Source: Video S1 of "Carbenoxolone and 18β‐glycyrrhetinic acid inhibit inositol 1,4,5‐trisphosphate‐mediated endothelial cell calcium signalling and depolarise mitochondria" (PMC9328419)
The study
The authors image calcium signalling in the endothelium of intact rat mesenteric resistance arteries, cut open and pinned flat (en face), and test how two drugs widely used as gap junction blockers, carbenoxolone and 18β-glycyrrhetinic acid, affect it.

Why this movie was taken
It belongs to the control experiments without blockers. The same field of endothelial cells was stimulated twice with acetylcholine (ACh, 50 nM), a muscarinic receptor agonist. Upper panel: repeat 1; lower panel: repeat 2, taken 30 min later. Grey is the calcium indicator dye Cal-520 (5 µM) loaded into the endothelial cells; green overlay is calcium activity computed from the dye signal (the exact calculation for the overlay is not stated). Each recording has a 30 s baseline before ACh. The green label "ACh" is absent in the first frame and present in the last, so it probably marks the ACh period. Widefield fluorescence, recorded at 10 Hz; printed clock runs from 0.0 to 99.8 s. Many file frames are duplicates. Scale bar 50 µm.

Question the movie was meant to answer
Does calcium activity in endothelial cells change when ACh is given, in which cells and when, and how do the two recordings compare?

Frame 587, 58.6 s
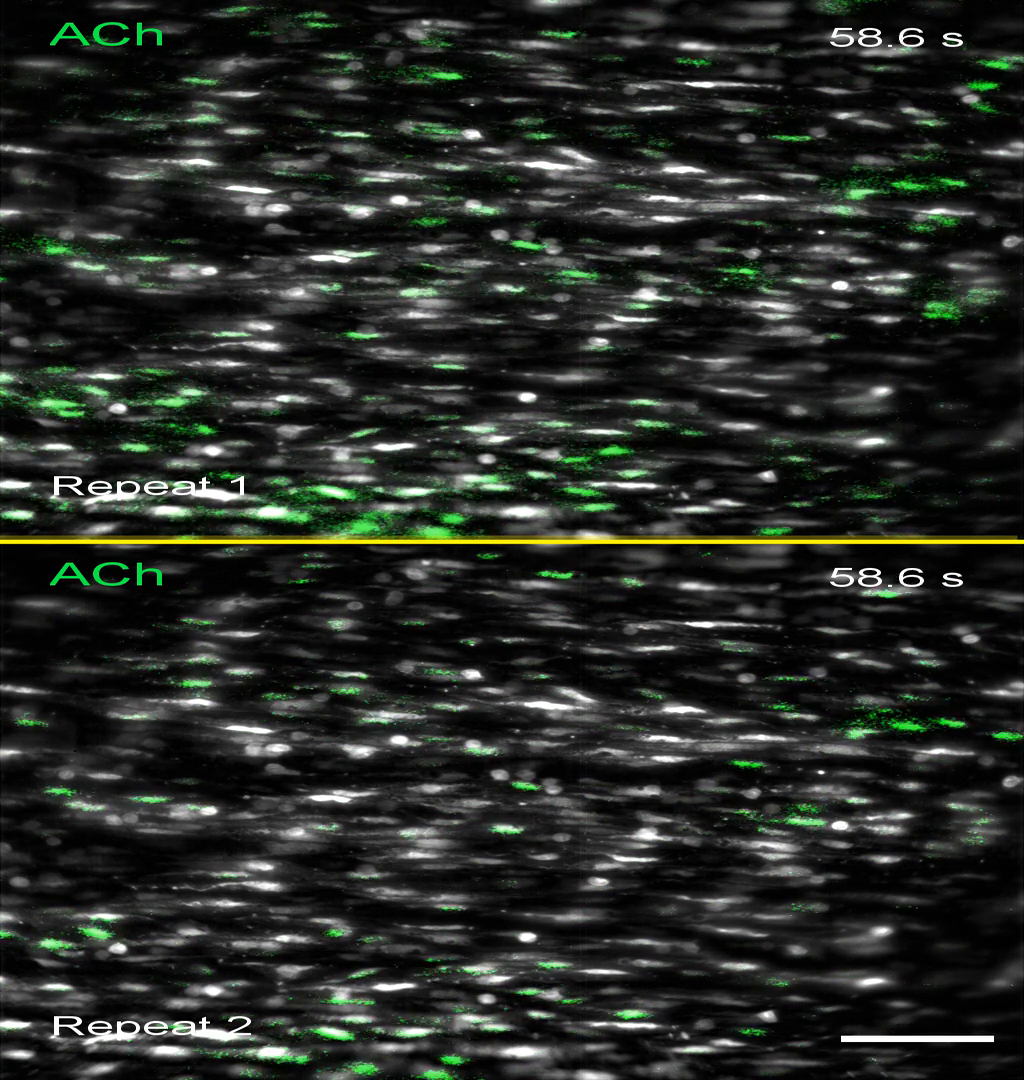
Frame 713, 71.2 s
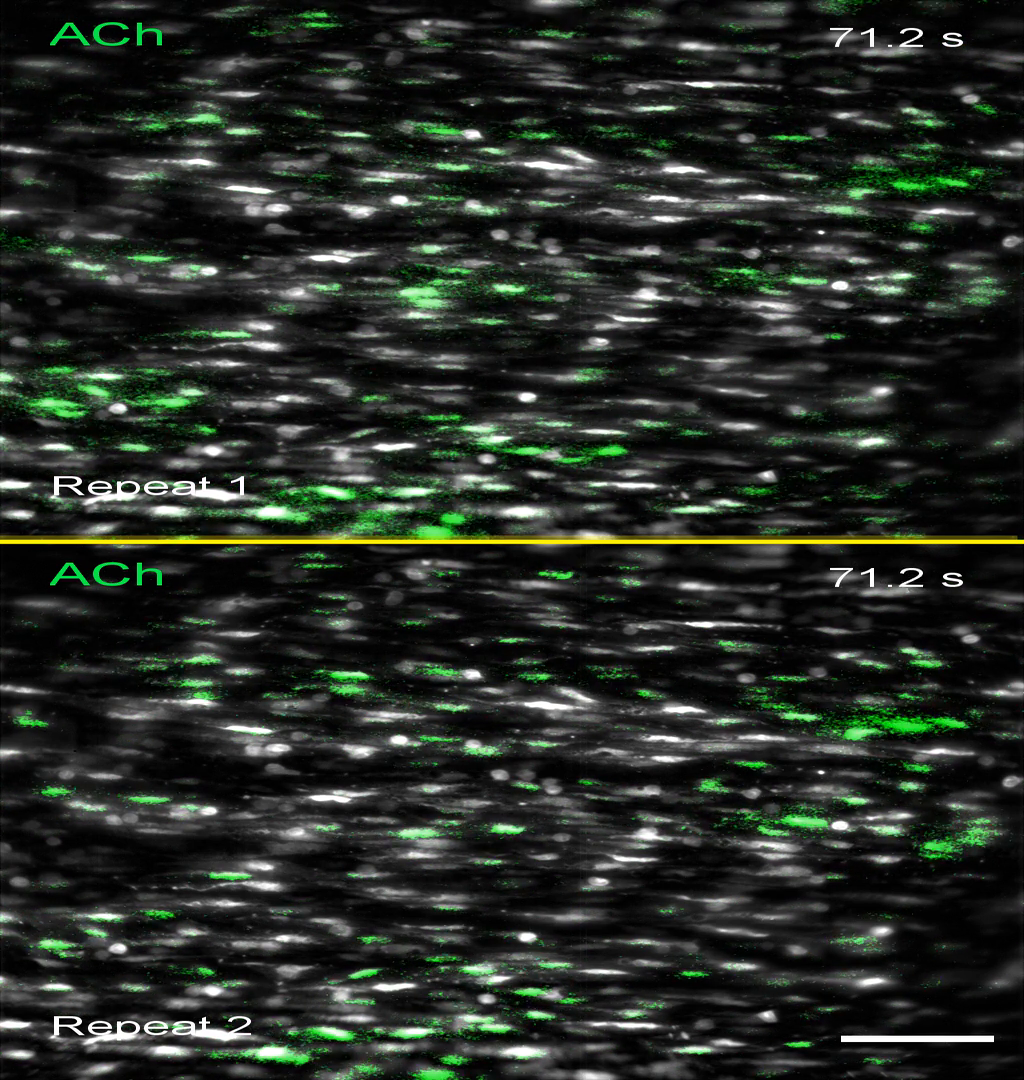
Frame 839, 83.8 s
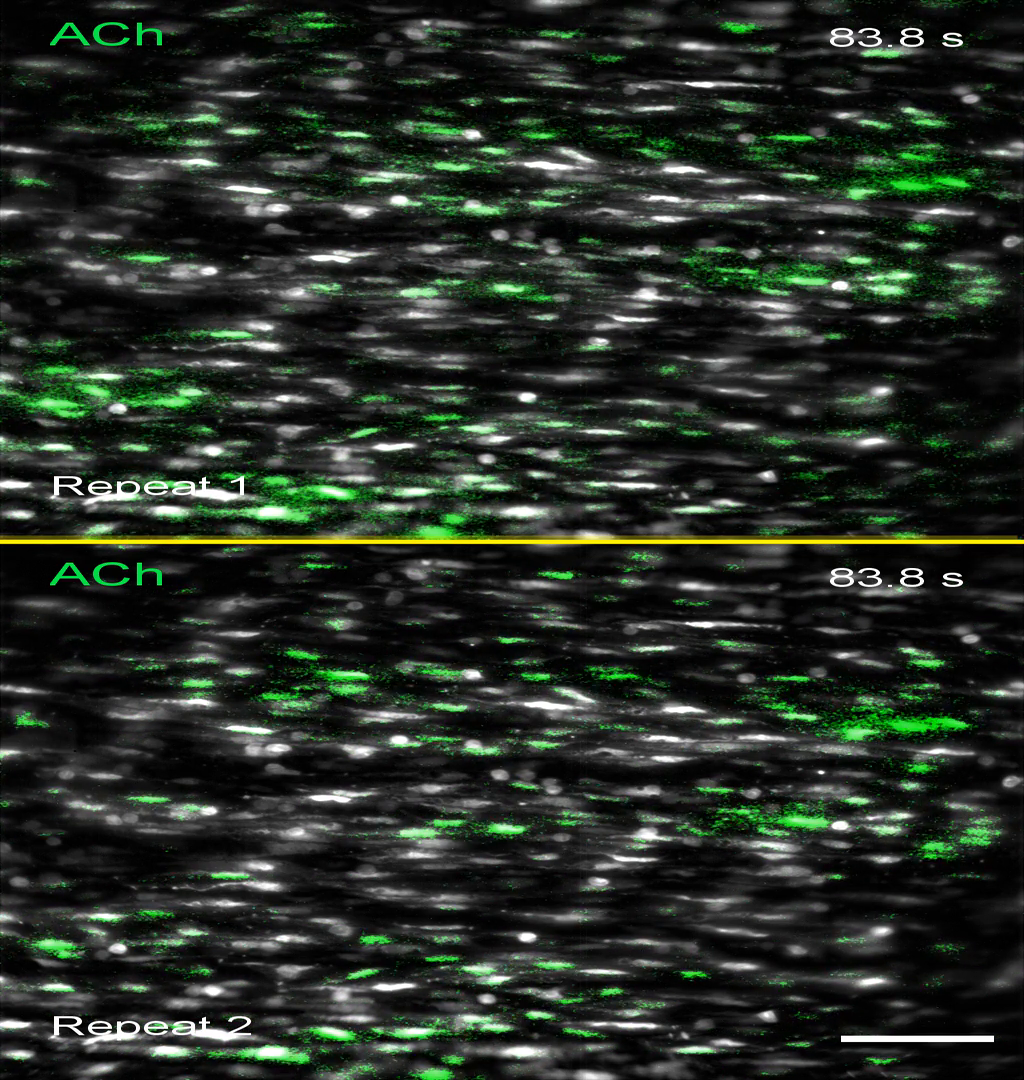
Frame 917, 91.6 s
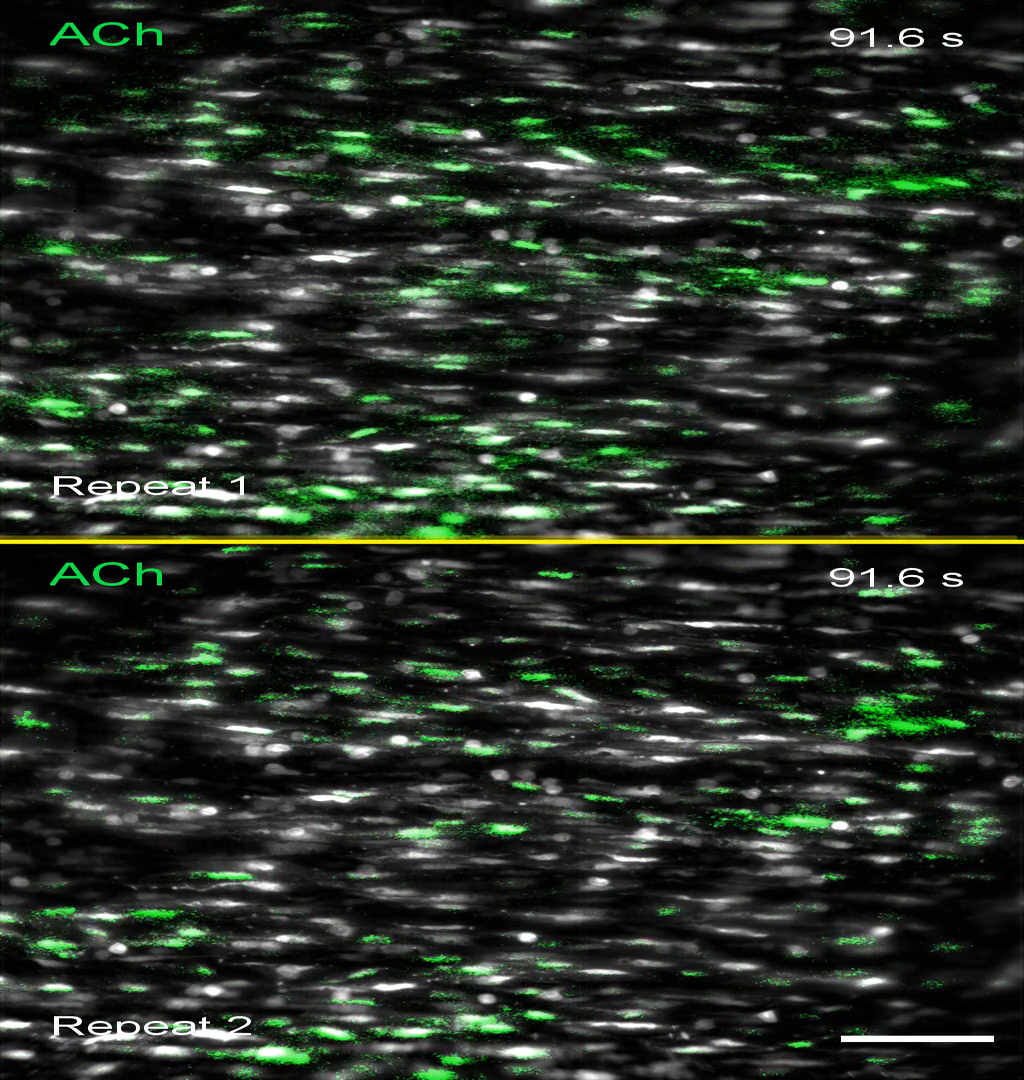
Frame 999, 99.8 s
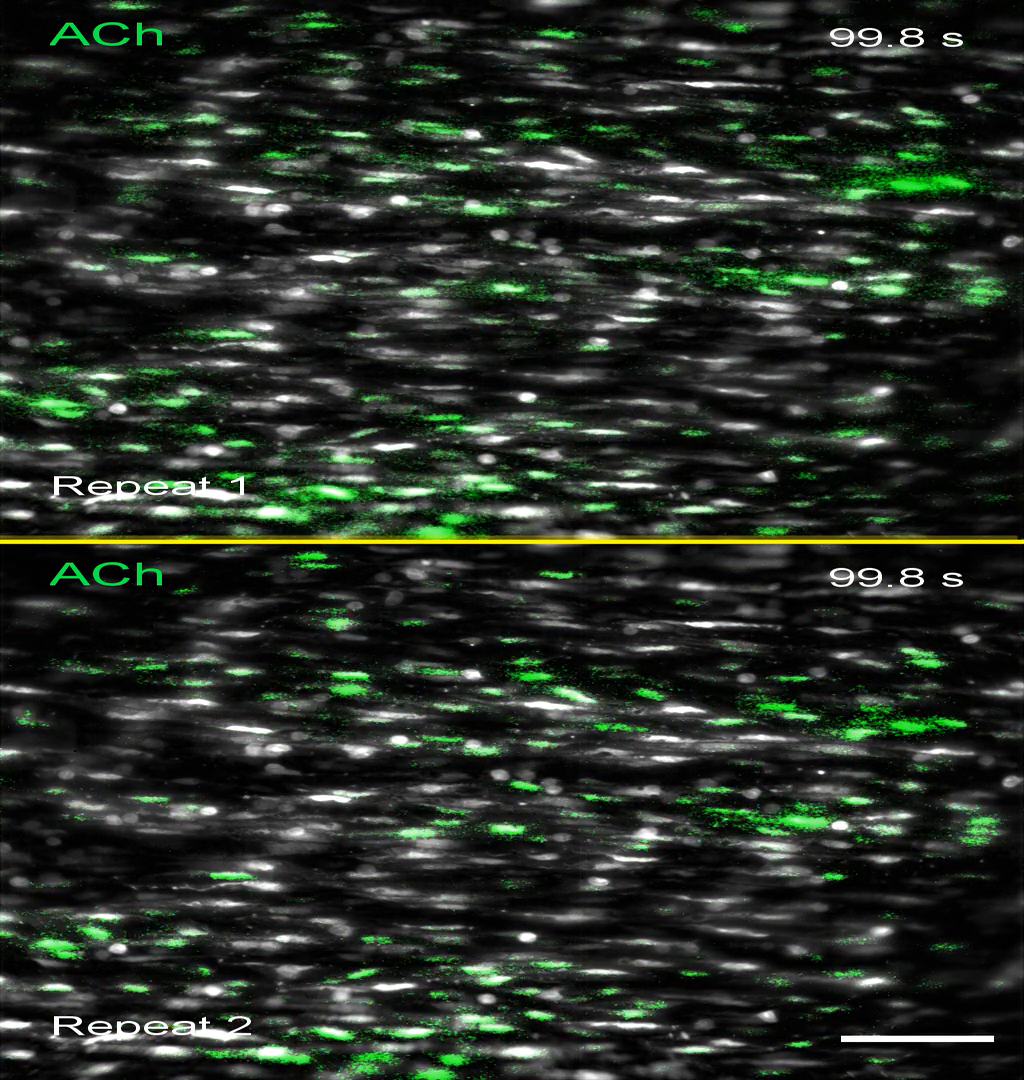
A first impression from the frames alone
Each cell seems to keep its own calcium pace across 30 min, while its phase is reset. Seen and measured in the notes: the upper-left pair in repeat 1 fires at about 52-54, 64-66, 78 and 92-94 s. In 42 cells pulsing in both repeats, the typical interval was 14.6 s, then 13.0 s, with rank correlation 0.65, yet the repeats end out of phase. Known: IP3-driven oscillation rate depends on IP3 level, IP3-receptor state, and store refilling. Inference: pace is a lasting trait of a cell or its neighbourhood, so the layer is a set of differently tuned oscillators rather than one rhythm with noise. Because the pulses are out of step, the summed signal reaching the muscle could stay fairly steady. The limits are few cycles per cell and an overlay of unknown calculation.

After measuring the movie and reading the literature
Artery-lining cells partly keep their calcium pace
In one patch of artery lining given acetylcholine twice, 30 minutes apart, 31 of 59 regularly pulsing cells came within 10% of the pace expected from their first run plus a shared speed-up, against about 16 expected by chance, but timing inside each cell stayed irregular.

Endothelial cells answer acetylcholine with one large calcium rise, then settle into habits: some pulse every 10-20 s, others climb to a plateau. Does a cell's tempo persist for 30 minutes? The decisive tests, several exposures with long raw traces in several arteries, cannot be run here. This is one field, two exposures and few pulses per cell, seen through a processed overlay.

The pulses are real in the overlay, and the upper-left example matches the reader's times. Typical intervals also match. The correlation of 0.65 does not: counting peaks gave -0.15 to 0.44, while autocorrelation, which tolerates missed pulses, gave 0.25-0.59.

In 59 regular oscillators rho was 0.51 by autocorrelation (block bootstrap 0.29-0.73) but 0.27 by peaks. Repeat 2 was faster in 49 of 59. After removing that shared speed-up (ratio 0.84), 31 of 59 lay within 10% of expected pace, against 16.3 for shuffled cells; the loosest selection gave 63 of 163 against 39.9. Noise, level and brightness explain part: partial rho 0.37, p=0.002.

Is it the cell or its neighbourhood? Both. Shuffling only within small blocks leaves a null of 0.25, so part is local; the remainder is significant but modest (p=0.012). Subtracting neighbours leaves 0.47, yet very close regions share pace (0.44).

Two corrections to the first reading. Pace is a weak trait: intervals vary nearly as much within a cell as between cells (ICC 0.04-0.21), so tuning and noise coexist. And phase is not scrambled by the pause: acetylcholine starts both runs together, and coherence falls from 0.89 to 0.20 over four pulses. Correcting for speed removes the early mean shift but not the scatter. The summed signal is fairly smooth but ripples about twice as much as independent cells would; an effect on muscle was not tested.

Sustained level (0.89) and plateau-versus-pulse habit (0.72) repeat better than pace. Video S2 gave only eight usable regions and no firm answer.

The source paper's figures for this and related experiments show counts, amplitudes and overlaid traces, no interval comparison. Carotid work already shows repeatable initial waves followed by unsynchronised oscillation, and HEK-cell work describes cells with their own average interval and random timing. A mesenteric study argues that the agonist, not the cell, sets the pattern, a caution here. What is new is modest: a cell-by-cell interval comparison in intact artery, with a shared speed-up. Cause and mechanism are untested.

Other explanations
1. Threshold, brightness or noise carried over. FOR: controls lower rho from 0.51 to 0.37; late level itself repeats (0.89). AGAINST: partial p=0.002; shuffles stratified by level, SD, grey, x or y all p<=0.002. About 20% that it explains all.

2. Selection or estimator luck in a short window. FOR: weak or null peak-based results; repeat-2 periods agree only moderately between estimators (0.51, against 0.86 in repeat 1). AGAINST: shuffles use the same selected cells, and six selections agree. About 20%.

3. Local trait (neighbourhood, focus, ACh delivery) rather than single cell. FOR: within-block null 0.25, close-pair similarity 0.44, onset repeats (0.81). AGAINST: observed 0.51 exceeds the within-block null, p=0.012; little similarity beyond 25 px (0.07 at 25-50 px). Contributes; about 20% that it explains most.

4. Phase reset by the pause (reader). FOR: trains end nearly incoherent (0.20 at pulse 4, p=0.067). AGAINST: first transients coincide (0.89) and coherence falls pulse by pulse. Stretching repeat 2 by the common factor removes the mean shift at pulses 2-3 but not the scatter (coherence 0.52, 0.16, 0.18), so a speed-up alone does not explain it.

5. Independent cells give a steady sum (reader). FOR: ripple of the mean SD 2.6 and 2.1 against about 18 and 17 in single cells. AGAINST: about twice the independent-phase null of 1.2. Muscle effect untested.

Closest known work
Nearest: PMC4836367 (opened, passages; rat carotid). Same: three ACh applications in one artery give approximately repeatable initial waves and amplitude, then asynchronous oscillations that do not entrain; cells differ in ACh sensitivity, and similar cells cluster. Left as new: pulse interval compared cell by cell between exposures, and the shared speed-up; not in the passages read.

PMC12373179 (opened, passages; HEK293): average interval differs widely between cells, 'each cell plays at its own pitch', with random timing. Same: cell-specific pace plus jitter. Differs: cell line; intervals about 57-239 s in the example cells.

PMC12621180 (opened, passages; mesenteric vein and artery): ACh gives repeated, roughly uniform oscillations in venous cells; active neighbours raise event probability; signalling pattern is said to be set by the agonist, not by intrinsic cell properties. This goes against a purely intrinsic reading, but it compares agonists, not repeats of one agonist.

PMC2793028 (opened, passages; mouse islets): period returns after diazoxide but resets faster after a glucose-free interval; weaker in single cells. Differs: metabolic oscillator, slower.

PMC5199124 (opened, passages): ATP responses reflect distinct cell states; no repeat-interval test in passages read.

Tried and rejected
Ten peak-detection settings: weak, near or below zero in three strict ones. Peak intervals in the same 59 cells: 0.27. Spectral centroid: rho 0.41, partial 0.29. Purely single-cell pace: weakened by the within-block shuffle (null 0.25, p=0.012). Exact preservation of period: rejected because repeat 2 is faster. Phase recovery by stretching repeat 2: failed to restore coherence. Time of pulse 2 after the first transient does not repeat by cell (rho 0.09; pulses 3 and 4: 0.16, 0.23). Sustained-fraction measure first gave NaN, fixed in a check (rho 0.72, n=173). Brief frame-difference spikes at 25, 50 and 75 s look like video key frames, far shorter than a pulse.

